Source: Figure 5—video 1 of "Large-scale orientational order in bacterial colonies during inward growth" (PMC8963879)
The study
The authors film colonies of rod-shaped, non-swimming bacteria growing on flat surfaces, and combine this with simulations to ask how the geometry of growth affects the arrangement of the cells, in particular when a crowd of bacteria surrounds an empty area.

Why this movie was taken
Randomly seeded colonies give closed areas of uncontrolled shape, so the authors set the starting shape themselves. Bacteria were spread on a surface and exposed to blue light through a photomask, killing those outside a ring (annulus). The strain is Bacillus subtilis BAK51 (TMN1138 background, flagellin gene hag mutated), labelled with GFP; fluorescence is shown in grey, so brighter means more GFP signal. The caption links the movie to Figure 5b, where the surface is a low-friction polycarbonate filter membrane fed from the nutrient plate beneath. Single panel. The printed clock runs from 00:00:00 to 12:30:00, read here as h:min:s. No scale bar is visible in the frames supplied; the optimised ring pattern is given as 400 µm inner and 800 µm outer radius.

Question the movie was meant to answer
How does a bacterial population that starts as a ring grow over time on this surface, at its inner and outer edges and in between?

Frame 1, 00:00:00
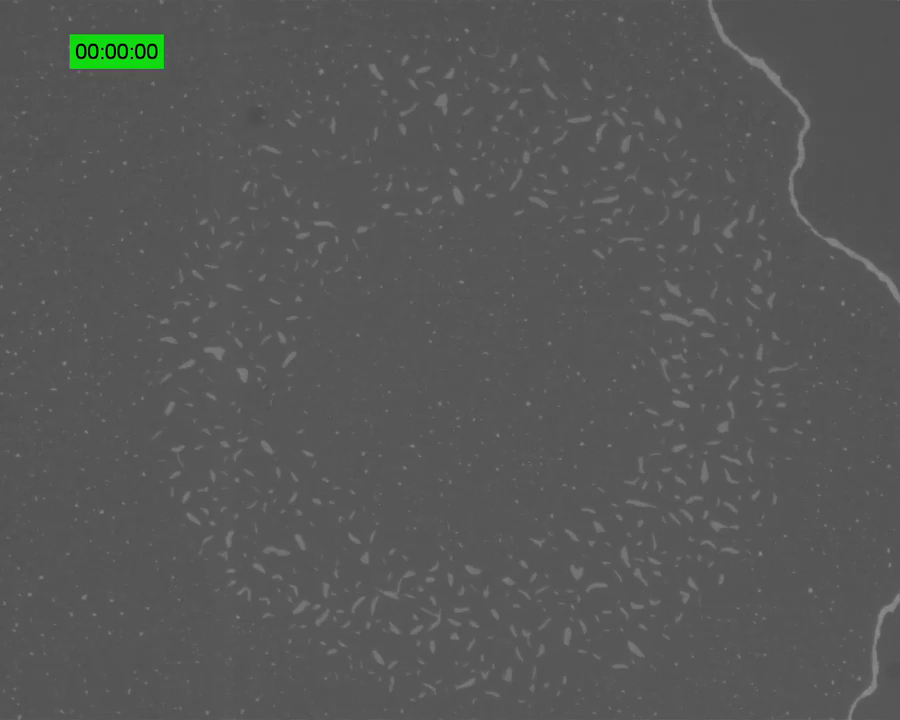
Each elongated body in the ring is probably a small clone of *Bacillus subtilis* rather than a single cell. At this scale a rod a few micrometres long would be little more than a speck, and many of these bodies are spindle-shaped, bent or branched. If so, the survivors had already divided several times before the clock started.

The rods elongate along their axis, divide at mid-cell and, lacking flagellin, cannot swim or swarm. They spread only as growth and division push neighbours apart, drawing nutrients through the membrane. Side-by-side contact tends to keep sister rods parallel, while low friction should let the patches slide and rearrange.

The blue light has left a living annulus: hundreds of separate clones, oriented in many directions with bare membrane between them. The specks in the central hole and outside the ring stay small, as expected of rods killed or arrested before they could grow, though a few could be viable.

The experiment asks what happens once these clones merge into one population with two free edges. The outer edge can expand into open space, whereas the inner edge advances into a shrinking hole, where its perimeter must shorten and cells may be forced to reorient. For now there is no continuous front at either edge.

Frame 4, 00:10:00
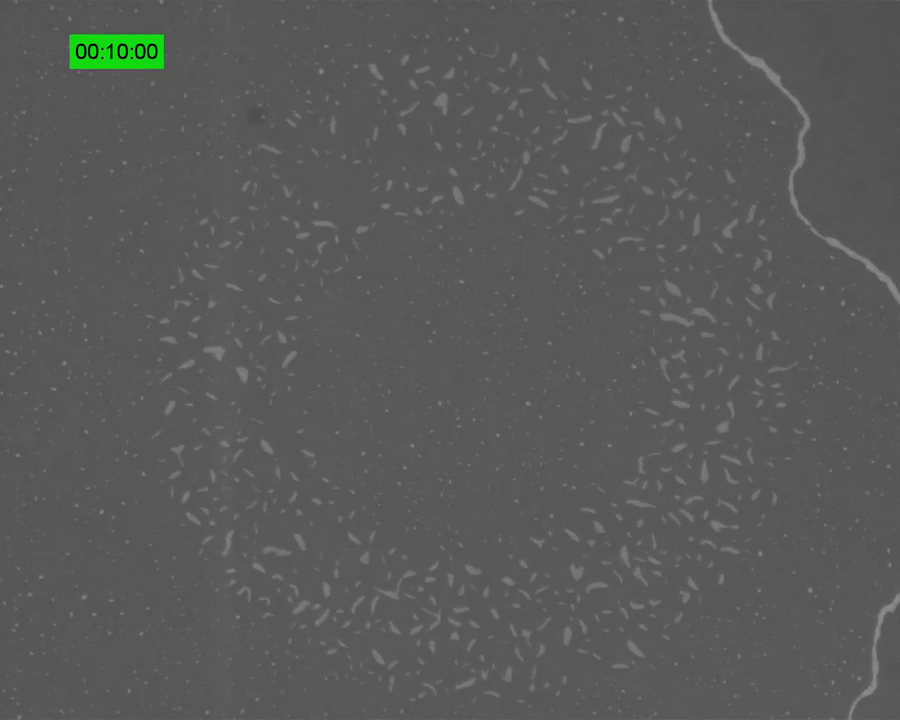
The clones barely changed in these ten minutes. Each keeps its place, orientation and outline, including the bent and branched ones, and no neighbours have newly joined. Any elongation is too small to distinguish at this magnification.

That is informative about pace. *B. subtilis* in rich, warm medium can double in 20 to 30 minutes, which would enlarge each clone by roughly a quarter to two-fifths over this interval. These clones are probably growing more slowly, perhaps because they are still adapting to the membrane or recovering from stray blue light, or because the temperature is low. One short interval cannot separate these.

The stillness also fits cells without flagella: even on a low-friction membrane they do not drift or spread while isolated, since no neighbour is pushing on them. The specks in the hole and outside the ring show no growth either, consistent with killing by the light, though ten minutes is too short to rule out slow survivors.

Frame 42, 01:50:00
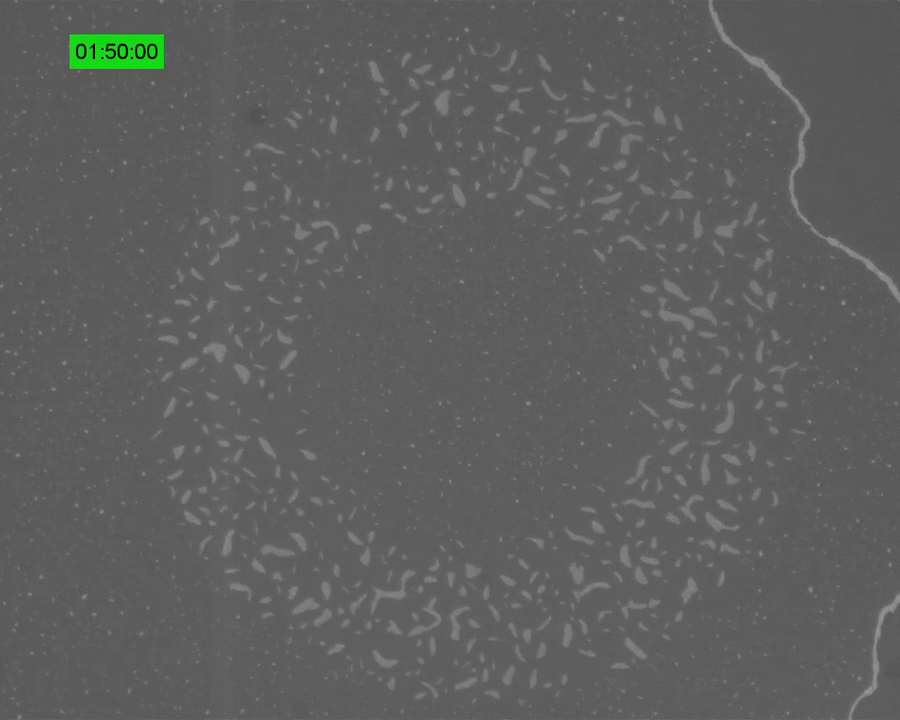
The clones are growing steadily but slowly, and neighbours have begun to meet. Over 100 minutes most have thickened or lengthened in place, and some have joined end to end or at an angle into sinuous or branched patches, for example along the inner edge and in the crowded lower ring. A few slender clones have become blunter and more compact, probably as elongating rods buckle or slide alongside their sisters, adding width as well as length.

Covered area has risen well short of the 10- to 30-fold that 20- to 30-minute doublings would give. This strengthens the case for slow growth, and its persistence makes a brief recovery lag less likely as the whole explanation.

Clones still keep their relative positions, so contacts arise from local expansion rather than migration. With gaps left to absorb growth, little pressure can build across the ring, and neither edge has clearly advanced. The specks in the hole remain small, further supporting killing or arrest.

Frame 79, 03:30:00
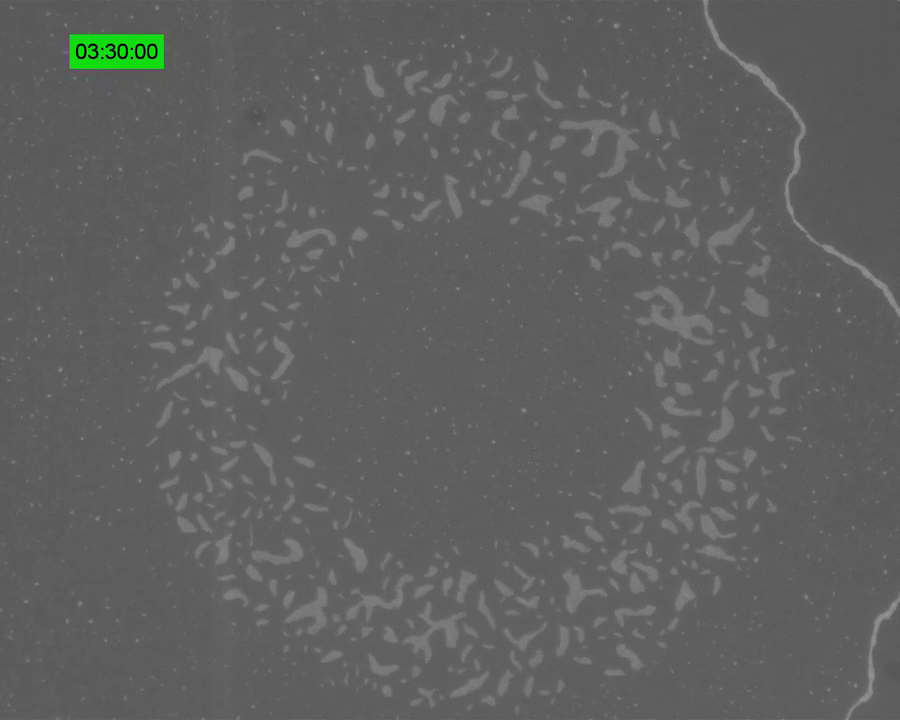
Neighbouring clones are now merging into larger branched patches, as continued growth and division close the gaps between them. On the upper right of the ring, a long patch and the hooked one beside it have joined into one thick, branching body. At the outer right edge, adjacent clones have fused into a compact block. Near the inner right edge, curved clones have met and almost enclosed a small pocket of bare membrane, a miniature of the ring's own geometry.

Joining happens gradually, and the branches keep the outlines of the clones that formed them. Low friction probably lets cells slide and realign locally, but this has not yet erased their differing directions. The patches widen without clearly brightening, consistent with cells spreading in a thin layer rather than piling up.

Much bare membrane remains, so growth still mostly fills gaps within the ring. Neither the hole nor the outer boundary has shifted appreciably, implying little ring-wide pressure so far.

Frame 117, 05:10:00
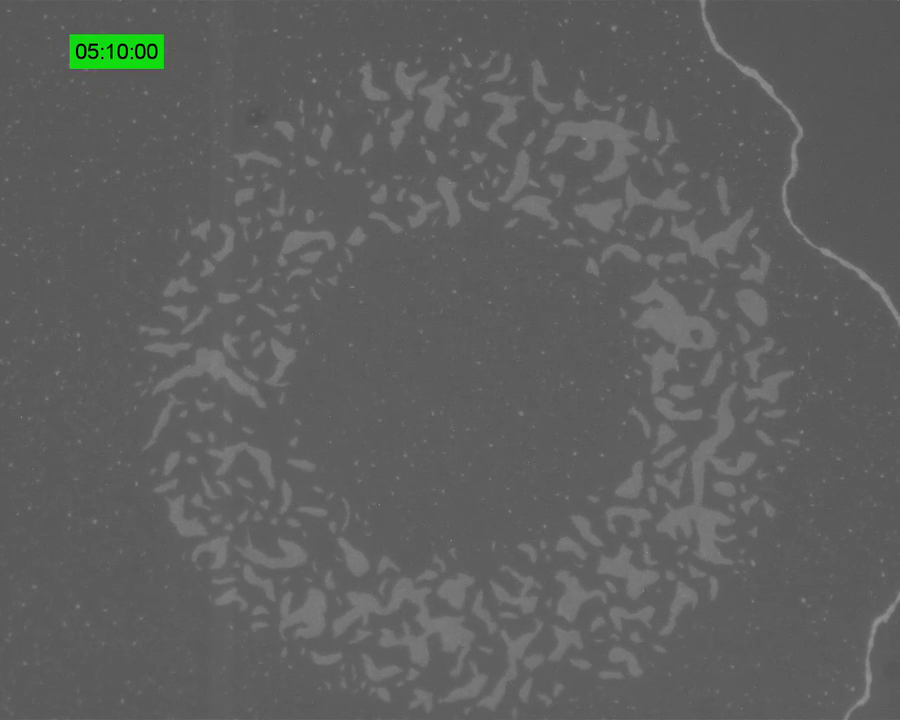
The clones are now linking into an uneven network, because growth closes the narrow gaps first where survivors were densest. On the right side of the ring, a straight clone and the curved one above it join almost end to end into a long sinuous band, which later connects with the branched patch below. Clones in the lower right merge into a cross-shaped patch, while the sparser upper left remains mostly separate.

The pocket near the inner right edge is now fully enclosed and has become a small, rounded hole, while the notch between the neighbouring arms has largely filled. Cells there are growing inward from all sides, so their free edge must shorten. Low friction probably helps them slide and reorient as it does, but individual rods cannot be resolved.

The main hole has hardly shrunk, with its edge still broken into separate clones. Expansion is therefore still absorbed mainly by gaps within the ring, and the hole's specks still show no growth.

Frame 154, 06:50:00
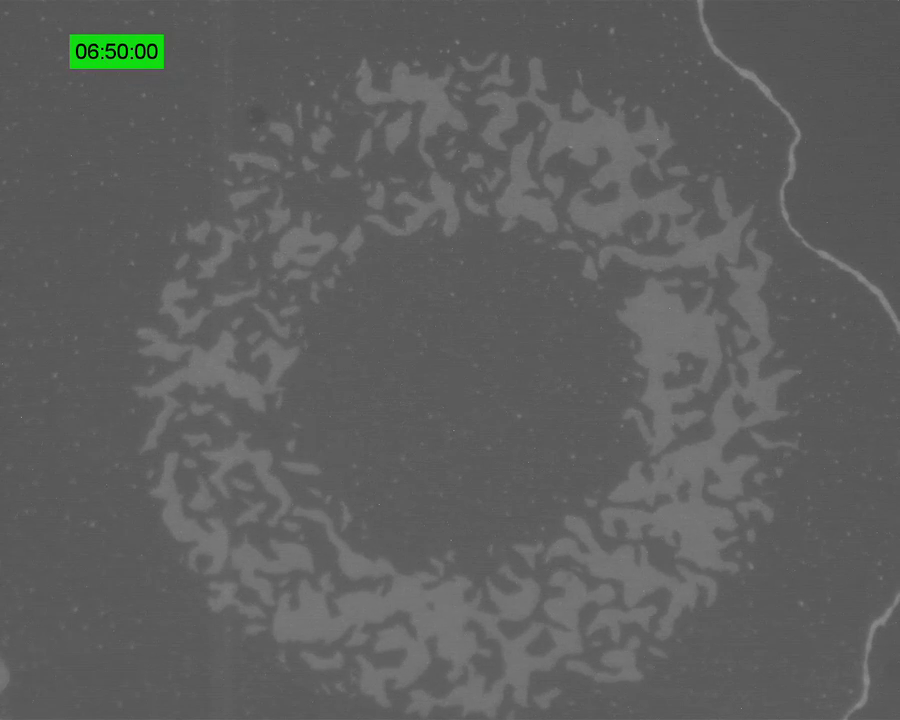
The ring is changing from a set of linked clones into a connected sheet, because each merger leaves less bare membrane to absorb growth. In the right and lower sectors, patches have fused into broad tracts, and much of the bare membrane there is now reduced to narrow channels and enclosed pockets. The sparser upper left lags, so local survivor density still sets the timing.

The small rounded hole near the inner right edge shrank gradually and is now filled. Cells can therefore close an enclosed gap by growth alone, although how the rods turned as its rim shortened cannot be resolved. Below it, a larger pocket persists.

The inner edge is becoming more continuous: clones at the lower left have joined into a curved band along the rim, and the dense right-hand patch bulges slightly into the main hole. Growth is probably beginning to push outward from the fullest sectors, but elsewhere both edges remain ragged and have moved little. Patch brightness stays fairly even, giving no clear sign of piling up.

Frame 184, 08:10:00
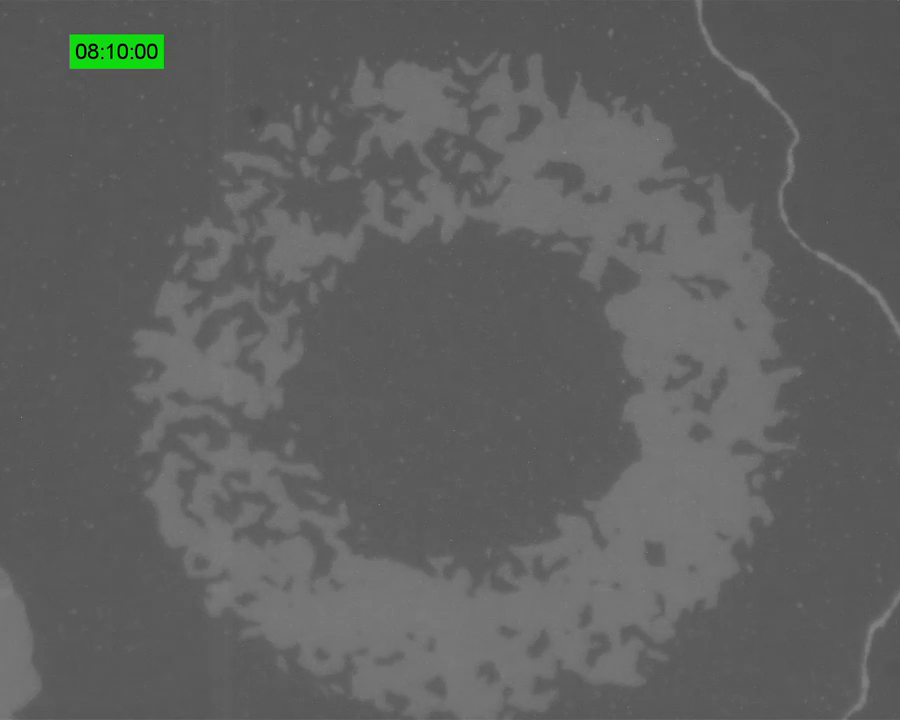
The right and lower sectors are becoming a nearly confluent sheet, because growth has used up most of the bare membrane between clones. The channels there first pinched into separate pockets, and these then shrank: in the lower right, one channel became a small isolated hole, and the larger pocket near the inner right edge has narrowed to a curved slit around an arm of cells growing into it. The sparser left and upper left sectors still have open gaps.

With fewer internal gaps, new cells probably push increasingly on the free edges. The right inner edge has become continuous and smoother and has advanced modestly into the hole, while the outer right edge keeps its projecting clones in nearly the same places. Whether rods have turned along the smoother rim cannot be resolved.

A separate colony, probably founded by survivors beyond the ring, has entered at the lower left. Its smooth front advances faster than either edge of the ring's right sector, as expected if a packed population has no internal gaps to absorb growth.

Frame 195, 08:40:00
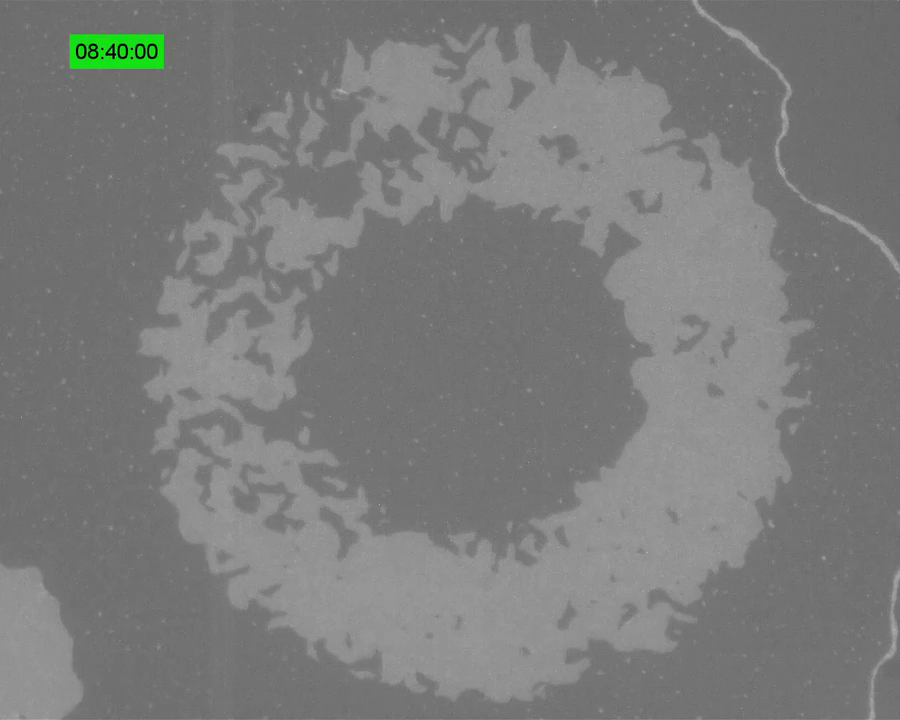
The ring is still spending most of its growth on filling internal gaps, and its dense right and lower sectors are now close to confluent. In the right sector a branched pocket narrowed to a slit and then vanished, and in the lower right several holes have shrunk to dots or closed. Larger pockets have shrunk but persist, as expected if rods push in from all around the rim, since a small gap needs little added growth to fill. The left and upper left remain an open network.

The main hole and outer boundary have hardly changed size; the hole loses only about 4% of its area, although parts of the right inner rim look smoother. Whether rods there are aligning along the edge is unresolved.

The whole field, dead specks included, turned by about 4 degrees and shifted, so this is membrane or plate movement, not migration. Once that is allowed for, the lower-left colony still advances two to three times as far as the dense sectors' edges, which supports the idea that packed cells without gaps put all their growth into the front. The late brightening also affects bare membrane, so it does not report more GFP.

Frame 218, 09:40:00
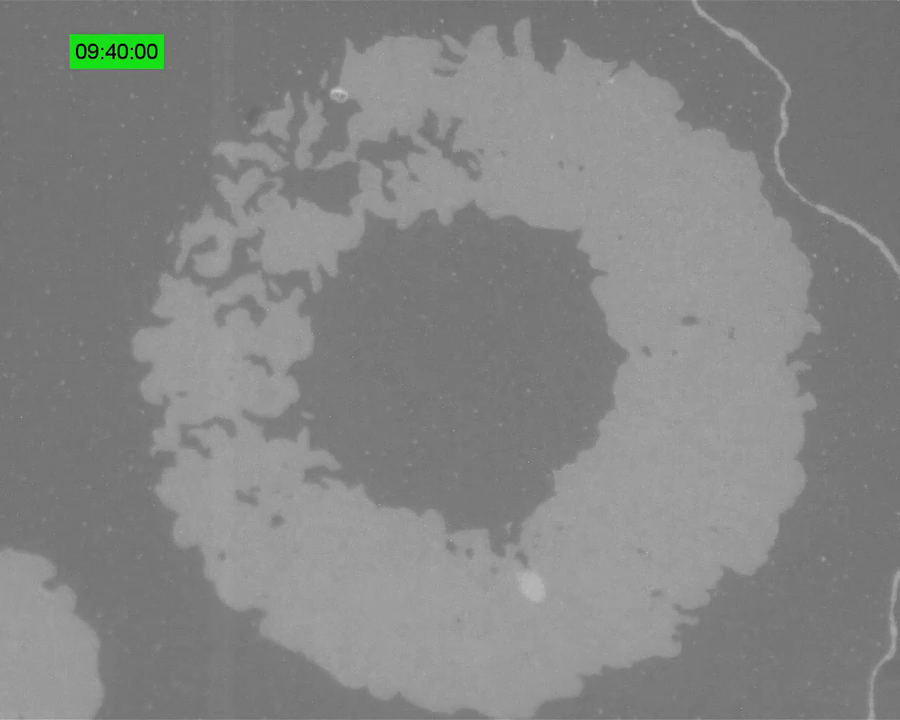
The dense sectors now push on both free edges because little internal space is left to absorb growth. In the right sector, cells fill nearly all the pockets, including the triangular notch at the upper right rim, which sealed off and then vanished. The inner front moves into the hole while the outer front expands by a similar distance and absorbs many, though not all, of its projecting clones. The upper left is still an open network with nearly stationary edges, strongly supporting gap filling as the brake. The separate colony's front, which had been well ahead, is now only a little faster than the right sector's edges, as expected when the ring there becomes as tightly packed as the colony.

Near the lower inner rim, a brighter oval patch appears at 09:30 and roughly doubles in area within ten minutes. Its signal is about 1.6 times that of the surrounding sheet, so cells there are probably being squeezed into a second layer, stacking GFP. That growth outpaces the slow division inferred earlier, so the patch probably recruits cells from the sheet below. It lies a short way behind a persistent pocket, so crowding may be locally high even though open space is nearby. Cell orientation there is unresolved.

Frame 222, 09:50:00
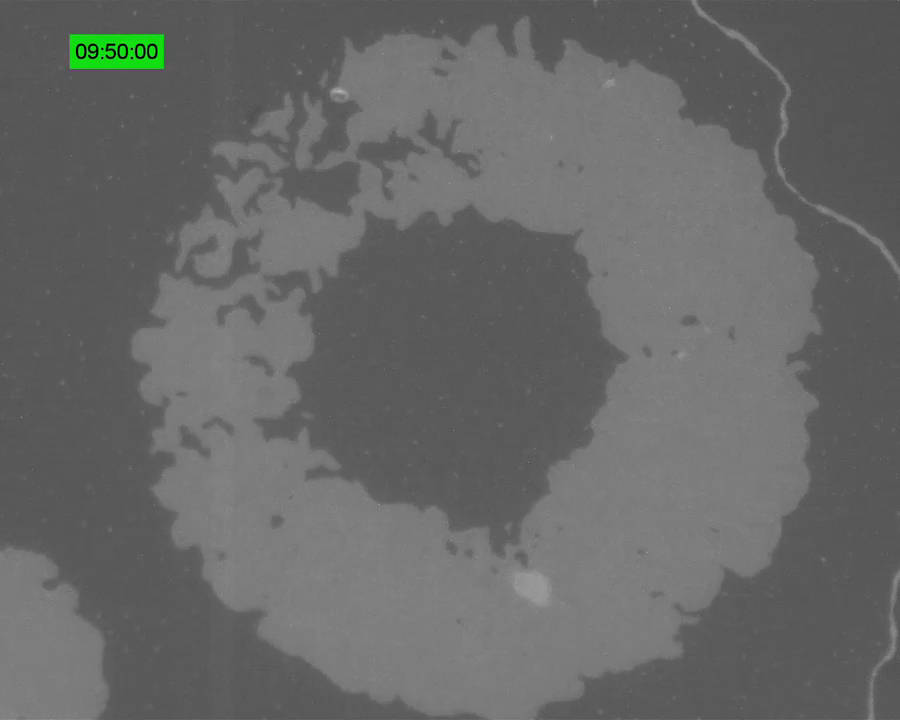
Crowded cells in the dense sectors are probably starting to stack at more than one site. The bright patch near the lower inner rim has grown by about two-thirds in ten minutes, still much faster than slow division alone would allow, so it is probably recruiting cells from the sheet beneath. Two small brighter spots have appeared in the right sector beside leftover pockets, and another near the upper right outer rim has become more distinct. The sparse upper left, still able to grow into gaps, has none.

In *E. coli* and *Vibrio cholerae*, mechanical pressure within the layer forces rods out of it (PMC4208374; PMC8599862). Stacking beside open pockets suggests stress is not relieved evenly, perhaps because packed rods jam or are locally misaligned; orientation is unresolved. The whole field dims together, so only these local contrasts are informative.

Both right edges advance slightly. A notch in the inner rim pinches off into a tiny hole, and a lower-left pocket fills, while the larger right-sector pocket persists.

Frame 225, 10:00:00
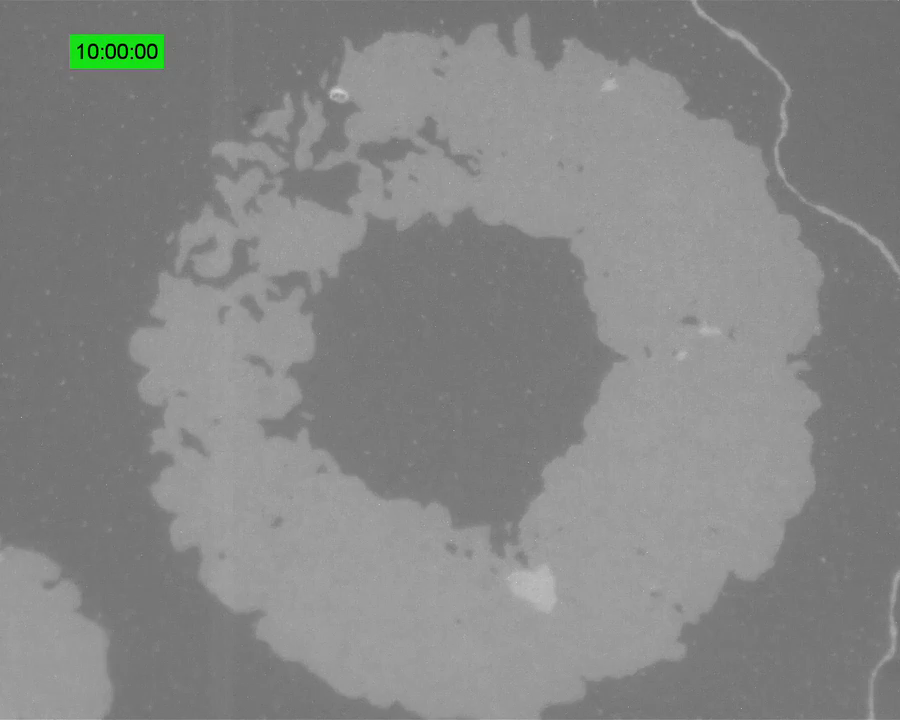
Crowded cells now appear to be stacking where expanding blocks of the sheet meet, at least in the right sector. There the faint spot between two leftover pockets has lengthened into a bright streak, and the neighbouring spot persists. These spots and the shrinking pockets lie in a band between the cleft in the inner rim and the one in the outer edge. The band is probably a seam where cells above and below push toward each other; when *E. coli* colonies collide, the second layer likewise starts where they meet (PMC4208374).

The large patch behind the lower inner notch has grown by half again. Since it appeared, its radius has increased by roughly the same step every ten minutes, so its margin spreads at a steady pace. That fits cells being added from the sheet around its edge better than division within the patch alone. It too sits beside unfilled gaps. Poorly matched rod orientations could stop cells sliding into those gaps, though orientation remains unresolved.

Beside the inner cleft, both flanks advance into the hole while its tip hardly moves, so it narrows. Small gaps fill at the lower left, but the sparse upper left barely changes. The overall brightening includes bare membrane, so it does not report more GFP.

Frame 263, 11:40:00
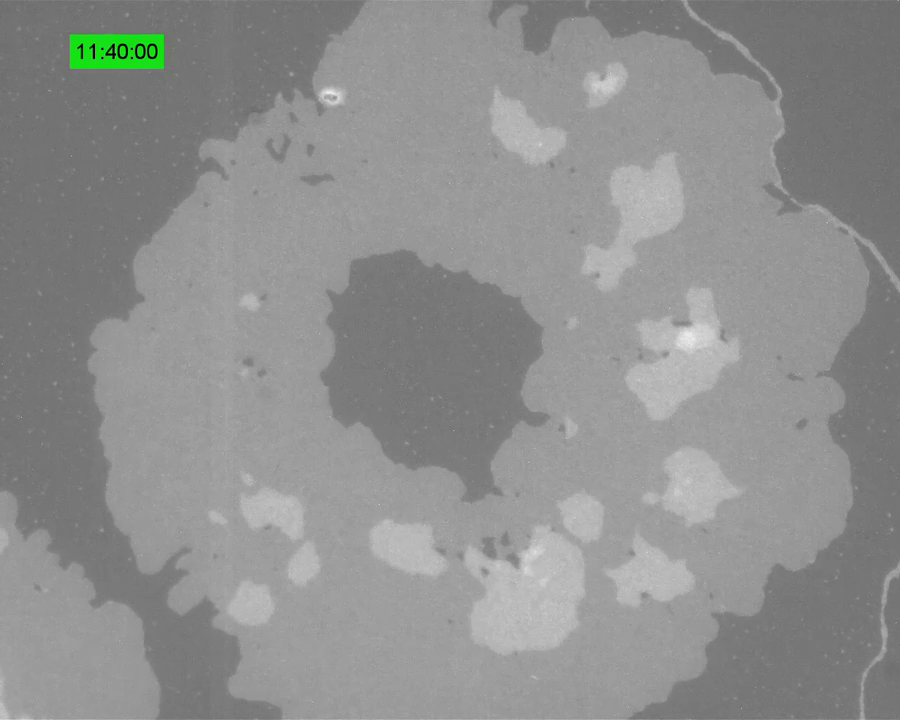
Growth is now going upward as well as outward, because the ring is almost confluent. Second-layer patches spread first through the dense right and lower sectors, then the upper right and lower left, with small ones arising late on the left after its gaps fill. They lie mainly midway between the free edges, where pressure is probably hardest to relieve because cells must push others outward or inward to make room. About half of the new patches start right beside a leftover pocket, far more often than scattered positions would, so pockets as well as seams seem to favour stacking. Still brighter cores in the largest right and lower patches suggest a third layer.

The hole loses about half its area as the upper left becomes a sheet with only a few gaps and most of the inner rim advances. The right cleft pinches into tiny pockets while its flanks bulge inward. Converging cells must rearrange or turn as this rim shortens, but rod orientation is unresolved.

Many persistent pockets hold their place on the membrane while the inner rim moves well away from them. Cells probably flow around them, which suggests something fixed to the membrane, such as a flaw or debris, rather than gaps carried along in a jammed sheet. The outer edge expands too, though less than the inner edge, narrowing the gap to the neighbouring colony.

